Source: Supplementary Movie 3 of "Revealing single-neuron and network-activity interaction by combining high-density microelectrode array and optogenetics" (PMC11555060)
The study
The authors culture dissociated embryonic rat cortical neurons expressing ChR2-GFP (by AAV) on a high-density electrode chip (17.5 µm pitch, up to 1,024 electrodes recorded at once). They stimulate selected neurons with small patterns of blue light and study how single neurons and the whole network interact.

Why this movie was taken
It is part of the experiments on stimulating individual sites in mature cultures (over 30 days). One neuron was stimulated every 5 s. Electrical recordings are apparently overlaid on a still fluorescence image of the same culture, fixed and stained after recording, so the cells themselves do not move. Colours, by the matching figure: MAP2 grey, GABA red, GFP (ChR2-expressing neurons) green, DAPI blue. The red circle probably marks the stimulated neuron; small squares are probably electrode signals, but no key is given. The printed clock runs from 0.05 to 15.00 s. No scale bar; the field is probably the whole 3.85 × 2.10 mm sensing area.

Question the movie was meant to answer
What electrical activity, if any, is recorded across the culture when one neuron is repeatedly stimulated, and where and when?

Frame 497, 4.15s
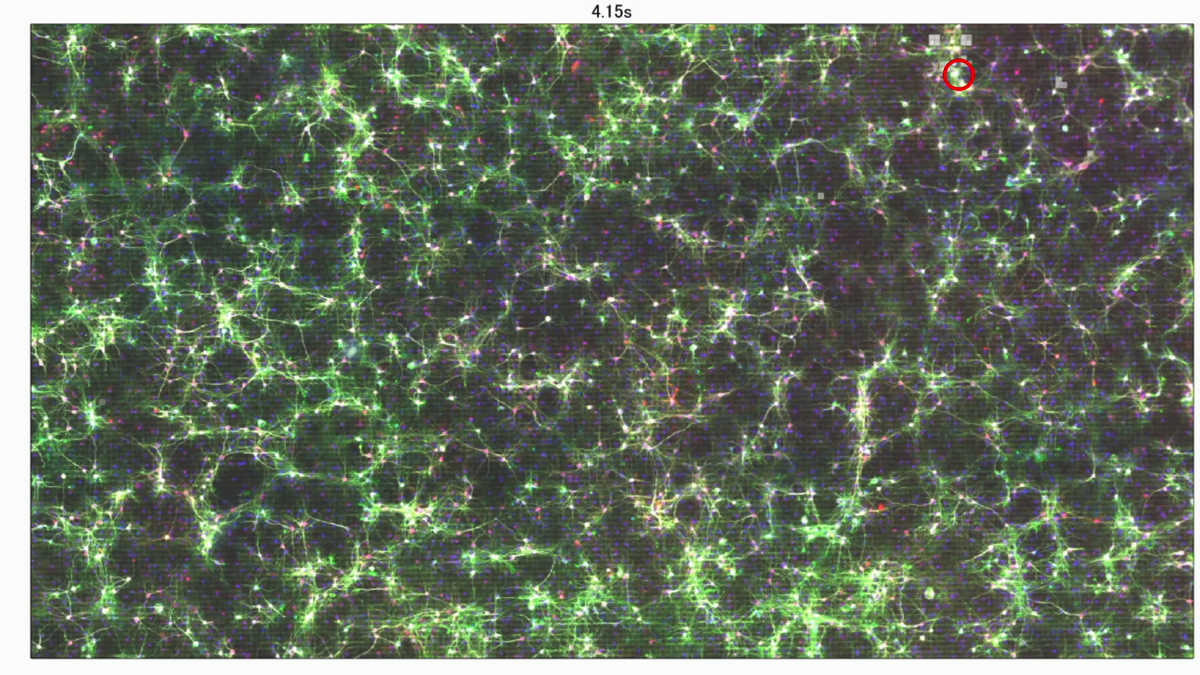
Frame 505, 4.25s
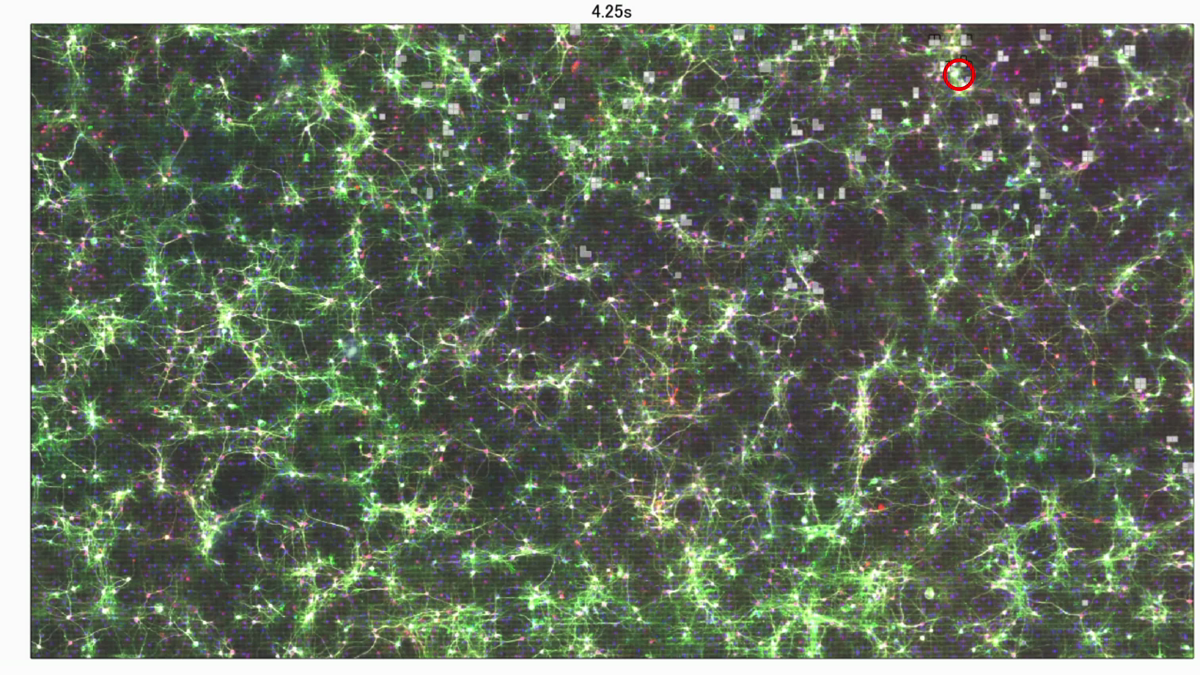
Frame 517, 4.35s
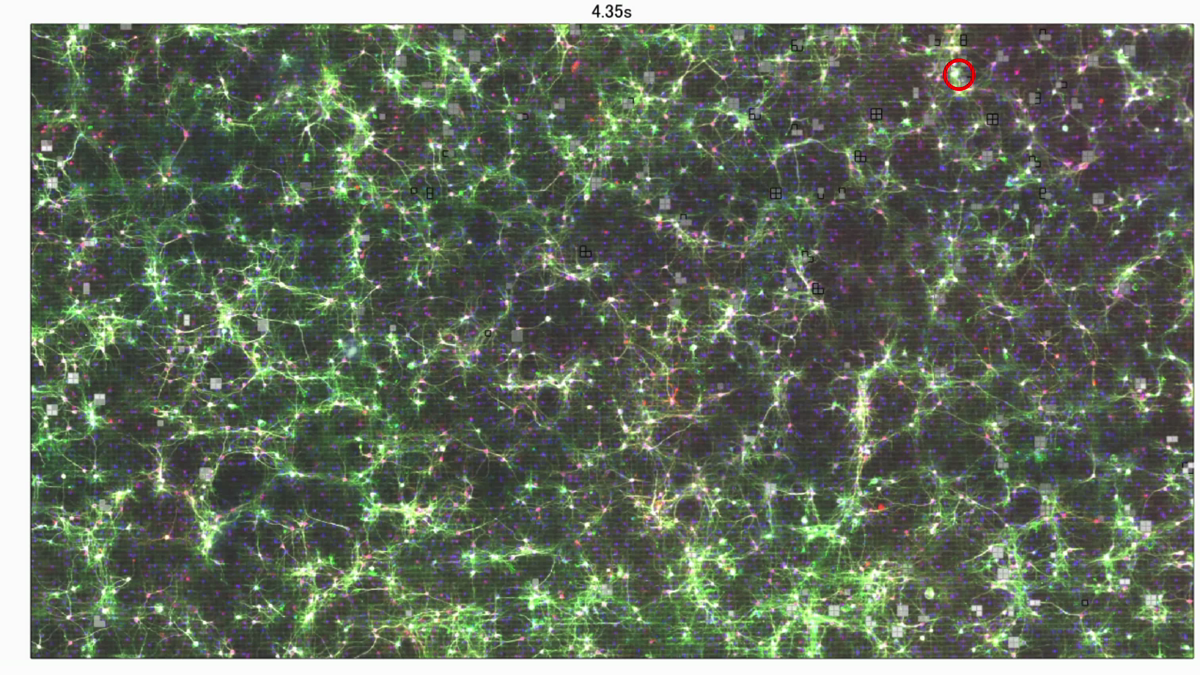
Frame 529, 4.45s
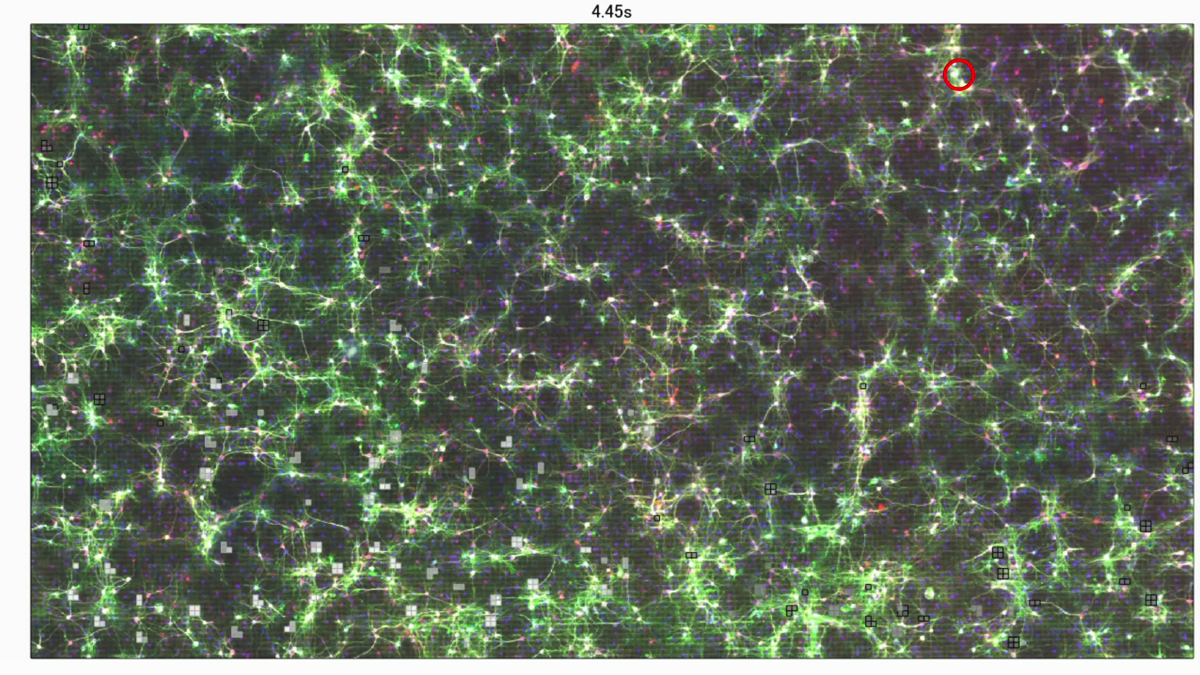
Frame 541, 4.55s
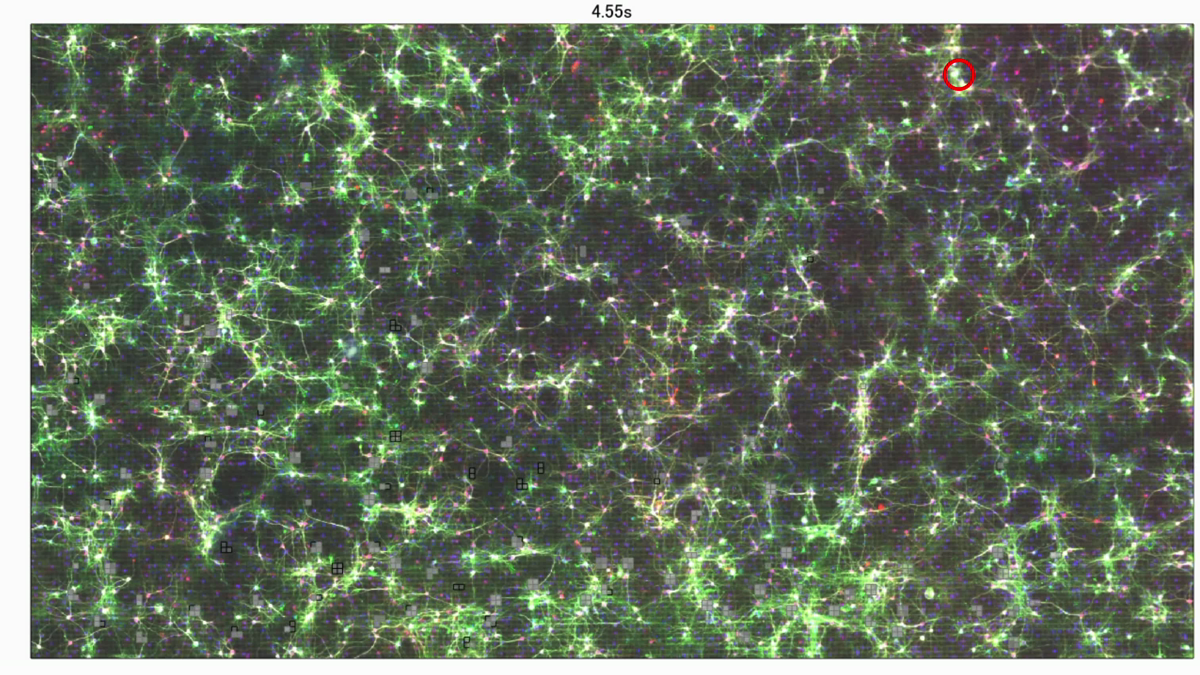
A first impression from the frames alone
The burst takes off when the next slot of the inferred 125 ms timetable arrives. Seen (notes): local firing starts at 4.10-4.15, 9.10-9.15 and 14.10-14.15 s, stalls, then jumps at 4.25, 9.30 and 14.30 s. Other groups in the movie keep to a 125 ms rhythm. If the target occupies the slot near x.125 s, the next slot falls at 4.25, 9.25 and 14.25 s. That is the same 50 ms step as the first jump and one step before the other two. Inference: the 150-200 ms hold may not be slow recurrent build-up alone. A second light pulse elsewhere may land on a network the target has just primed and tip it over. The leader effect would then need a pair of stimuli in sequence, not one neuron. The notes treat the delay only as intrinsic. Against this, the background describes one neuron stimulated every 5 s and no light timing is shown, so this rests on the inferred timetable.

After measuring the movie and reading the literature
Next light pulse comes too late to launch bursts
Other neurons in this dish do seem to be flashed in turn every 125 ms, but the paper's plot of 200 trials shows the network already recruiting from about 80 ms after the leader's flash, so the next flash is unlikely to be what launches the burst.

The experiment that would settle this, stimulating the leader without the pulse that follows it, was not found in the paper and cannot be run here. The verdict rests on timing.

The reader saw each burst begin near the circled neuron, pause, then spread, and asked whether a second light pulse 125 ms later launches the spread.

The timetable is real as a pattern. Outside bursts, all 31 phases that repeat in all three cycles lie within 25 ms of a 125 ms grid, covering 26 of 40 slots, and none of 2,000 random draws fits as well. The paper stimulates sites in sequence (Fig. 1e), and the review file gives 20-40 sites at 0.2 Hz. Forty sites in 5 s is 125 ms. That these flashes are light pulses, with one due near x.25 s, is an inference; the log was not available.

The movie cannot show that this pulse matters. The jump falls in its step in 1 of 3 bursts and one 50 ms step later in 2 of 3, which is compatible with either view. The hold is partly graphical: isolated responses stay lit about two steps (108 of 144 exactly two), though a few clusters near the target remain bright longer.

Fig. 6b is the better test. It aligns 200 trials on the leader's pulse. In a crop ending at about 125 ms, firing is already present over most of the height, by eye about four fifths, beginning near 80 ms. The latency map in Fig. 6d shows the leader's quadrant recruited at about 80-110 ms. Its earliest sites match 6 of the movie's 7 shared early clusters, tying figure to movie. A pulse at 125 ms cannot start what is already under way.

Several measurements limit this. Firing at 125 ms is still weak and peaks near 200 ms. A minority of trials are dark at 125 ms. Spontaneous bursts of the same class spread faster than induced ones. Cycle 1's jump is broad rather than focused on the target, and unrelated activity precedes cycle 2's burst. So a boosting role for the next pulse, or rescue of late bursts, stays open at about one in ten.

The likely biology is ordinary: a direct local response, a gap, then ignition by the local circuit, which is how the authors read it. A 2017 multielectrode study describes the same early and late responses. What is left as new is a caution about stimulus order, not a mechanism.

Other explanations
1. Next-slot pulse is necessary to tip the network (reader's idea). For: a following pulse probably exists and 1 of 3 bursts jumps in its step; the other 2 of 3 jump within the next 50 ms, which is also compatible. Against: most rows of Fig. 6b fire before 125 ms. About 4%.
2. Next pulse does not start the burst but strengthens it or rescues late starters. For: firing is weak at 125 ms and peaks near 200 ms; a minority of rows start later. Against: no step or stripe is visible at +125 ms, though a one-site response would be hidden. Untested. About 12%.
3. The preceding pulse (-125 ms) primes the network. For: a very faint stripe may be present near -125 ms in Fig. 6b (by eye), fitting the rotation. Untested. About 5%.
4. The 125 ms rhythm is a playback or sampling artefact. Against: different places light in different slots and repeat at the same phase over three cycles; random phases on the same 50 ms grid do not reproduce it. About 2%.
5. The hold is display persistence. Supported for much of the x.20 step, but a real quiet gap appears in Fig. 6b and the 6d raster.

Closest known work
Nearest: PMC11555060 (opened; the source). Same delayed burst over 200 trials and same sequential scheme; it does not discuss the following slot as a confound.
PMC5567348 (opened, passages; 2017): site stimulation gives an early direct response and a separate later network response, faster from leader sites. Same two-phase response; differs in using electrical stimulation and coarse electrodes.
PMC3704672 (opened; abstract): leader-site stimulation gives earlier responses, and evoked patterns follow spontaneous ones on a different timescale. Same idea; no sequential light.
PMC4337383 (opened, passages; 2015): two optical stimuli in sequence, about 1 s apart, in cultured cortical networks; the second response depends on the first. Same principle of hidden state; differs in patterned light and longer gap.
PMC3240185 and PMC4446271: seen in search only, not opened.
Left as new: only the caution that the rotation places a pulse 125 ms after the leader's; no new biology shown.

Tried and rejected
- Full float stack failed for memory; redone per frame.
- Raw frame-difference counts reacted to nearly every title change or compression change; replaced by cluster segmentation.
- Sampling artefact as source of 125 ms: random phases on the same grid do not reproduce it.
- Identifying the next-slot site in the movie: impossible, because all 3 of 3 cycles burst over that slot.
- Looking for a +125 ms stripe in Fig. 6b: none seen, but burst firing would hide it.
- Counting Fig. 6b trials one by one: impossible at this resolution (about 100 pixels for 200 rows).
- Using the movie's own jump times as a test: 50 ms steps are too coarse.
- Other movies cannot test it.

